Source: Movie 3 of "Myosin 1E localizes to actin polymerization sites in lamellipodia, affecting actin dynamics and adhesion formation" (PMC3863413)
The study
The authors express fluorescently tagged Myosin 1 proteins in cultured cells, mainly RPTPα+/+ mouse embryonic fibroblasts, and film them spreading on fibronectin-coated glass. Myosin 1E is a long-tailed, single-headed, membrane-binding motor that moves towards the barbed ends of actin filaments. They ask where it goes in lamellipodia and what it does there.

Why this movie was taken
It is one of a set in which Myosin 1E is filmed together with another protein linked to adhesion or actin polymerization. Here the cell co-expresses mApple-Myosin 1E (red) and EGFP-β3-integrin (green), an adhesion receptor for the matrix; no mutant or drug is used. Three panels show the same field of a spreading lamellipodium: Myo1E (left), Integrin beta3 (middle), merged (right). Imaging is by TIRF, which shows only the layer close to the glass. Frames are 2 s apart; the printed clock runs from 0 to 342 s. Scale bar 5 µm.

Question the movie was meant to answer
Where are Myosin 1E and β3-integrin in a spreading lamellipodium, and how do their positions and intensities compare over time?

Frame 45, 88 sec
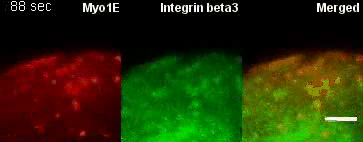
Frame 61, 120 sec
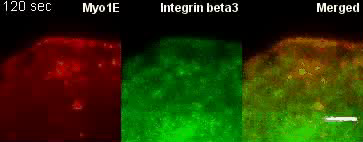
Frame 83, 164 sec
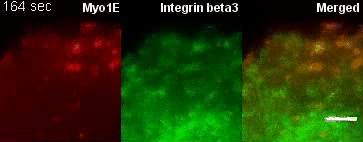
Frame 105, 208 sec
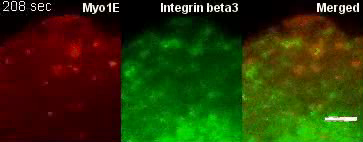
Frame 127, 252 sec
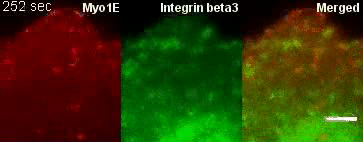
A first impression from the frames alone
Isolated Myosin 1E streak appears ahead of the visible cell before the lobe fills in behind it. Seen: around 194 s a short Myosin 1E streak lies several micrometres ahead of the integrin-rich margin with little matching β3-integrin. By 204-208 s a continuous lobe connects it to the cell. Flank patches rich in Myosin 1E also appear ahead of the ragged integrin margin from about 164 s, and the notes recorded an edge jump of more than 1 µm at 98-104 s. Inference: the lamellipodium may keep advancing above the TIRF layer and land tip-first, with Myosin 1E already on the tip membrane. A new or particularly rapid protrusion is the alternative. If landing is right, breaks in the visible rim do not always mean that polymerization or Myosin 1E recruitment stopped.

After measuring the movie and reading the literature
Cell front probably hidden, then lands tip first
In one spreading cell, a bright strip of Myosin 1E appears about 2 µm ahead of the visible edge and the gap behind it fills within about 15 seconds, probably because the thin cell front had risen out of the shallow imaging layer, kept extending, and came back down tip first.

The test that would settle this, epifluorescence or a membrane dye in this cell, does not exist for this movie. What follows is one event in one cell, with one related episode in another.

Seen. This fibroblast's front first moves outward at about 0.08 µm/s with a sharp Myosin 1E rim. Later the rim fades and the red edge broadens from about 4-5 to 10-12 pixels for some 50 s. At 192 s a bar of Myosin 1E about 4 µm long appears about 2 µm ahead of the blurred red edge and 2.5 µm ahead of the integrin edge. Its tip stays still while the gap behind brightens to near interior level by about 210 s. It is the largest sudden onset outside the cell. Compression freezes dim blocks, so timing is uncertain by several seconds.

Inferred. TIRF lights only the layer near the glass. A sheet that rises, extends unseen and settles tip first would give this order; I put it at about 70%. A real protrusion would need 2.4-14 times the earlier speed. In Movie 2 the edge blurs, seems to fall back, and reappears close to its extrapolated position. Fig. 2A, labelled as that movie, shows the epifluorescence edge running smoothly through the TIRF gap (by eye). That supports landing there; here it is analogy.

Against. With one jump test in all five movies, 13 of 15 band-jumps here followed strong blur, but only 6 of 11 in Movie 2; Movie 4 gave 3, Movie 5 one and Movie 6 none. Bands are not independent and blurred edges jump easily, so the link is weak. The streak also appeared later than constant speed predicts, so slowing must be assumed. No other movie shows a detached streak by eye.

The low integrin is real at first but does not show that integrin arrives later: Lifeact lags too in Movie 2, and the merged panel shows green earlier.

The source paper already reports periodic loss and return of Myosin 1E in TIRF with a persistent epifluorescence tip. Fig. 2C, from this movie, shows a return ahead of the edge; the still in Fig. S4A is an earlier time. What remains new is the tip-first streak and fill-in, n = 1. Cycling and poorly attached, ruffling lamellipodia are known. It is a useful example of known behaviour: a gap in a TIRF rim need not mean that protrusion stopped.

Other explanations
1. New or fast protrusion (about 18%). For: the codec could hide up to about 10 s, then 0.2 µm/s (2.4 times normal) suffices; not all jumps follow blur. Against: the tip is still while the gap fills; wide red edge beforehand; the Movie 2 epifluorescence edge shows no such jump. Not excluded for this cell.

2. Codec or display alone (about 4%). For: frozen blocks, block-line boundary. Against: mid-interval onset, persistence past keyframe 106, two coded panels.

3. Filopodium, debris, neighbouring process or ventral actin wave (about 8%). For: detached patch. Against: parallel to the edge and becomes the lobe margin.

4. Sub-claim, integrin-specific lag: not supported. Red/green falls over about 10-18 s, but Lifeact also lags Myosin 1E in Movie 2 (row 28: red 54/75/107, green 20/39/49 in frames 66-68), merged green appears earlier, and 561 nm light usually reaches slightly deeper than 488 nm (established knowledge).

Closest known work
Nearest: PMC3863413 (source, opened): same cells and probe; reports and plots periodic TIRF loss and return of Myosin 1E with a persistent epifluorescence tip. Left as new: one detached, tip-first streak with fill-in and its step-by-step order, in one cell.
PMC4167701 (opened in passages): β3-integrin-EGFP fibroblasts with membrane dye; cyclic lamellipodia, ruffling when poorly attached, advance towards integrin contacts at filopodia ahead. Differs: contact is integrin-positive and filopodial, confocal, no Myosin 1E.
PMC7239657 (opened, one passage): lamellipodia prone to lifting rearwards in ruffling, citing Bear 2002. No tip-first TIRF landing.
PMC3817791 (opened, one passage): up-lifting filopodia; loosely related.
PMC3206032 (search abstract only): integrin engagement after ventral actin waves.
Giannone 2004 and 2007, cited by the source for periodic TIRF actin, not opened.

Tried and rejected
Codec-only cause: rejected. The 10% haze front as proof of a raised sheet: rejected, it leads ordinary rims by about 10-12 rows too. Detached-ridge detector: finds the streak (frames 98-102) but also fires on ordinary rims in frames 1-15 and 57-61 and in Movie 4, and misses Movie 2, so unusable as negative evidence. Blur-then-jump test in all five movies: finds the streak region (f94-97, blur 2.5-4.0) and the late Movie 2 episode (f61-64), but also jumps with little blur and a few in Movies 4 and 5, so my earlier statement of no case at all in Movies 4-6 is narrowed to no detached streak by eye. Pixel threshold of 10 px is a different distance in each movie. Integrin-specific lag: not accepted. Nine literature searches did not return this exact event; titles and abstracts only.

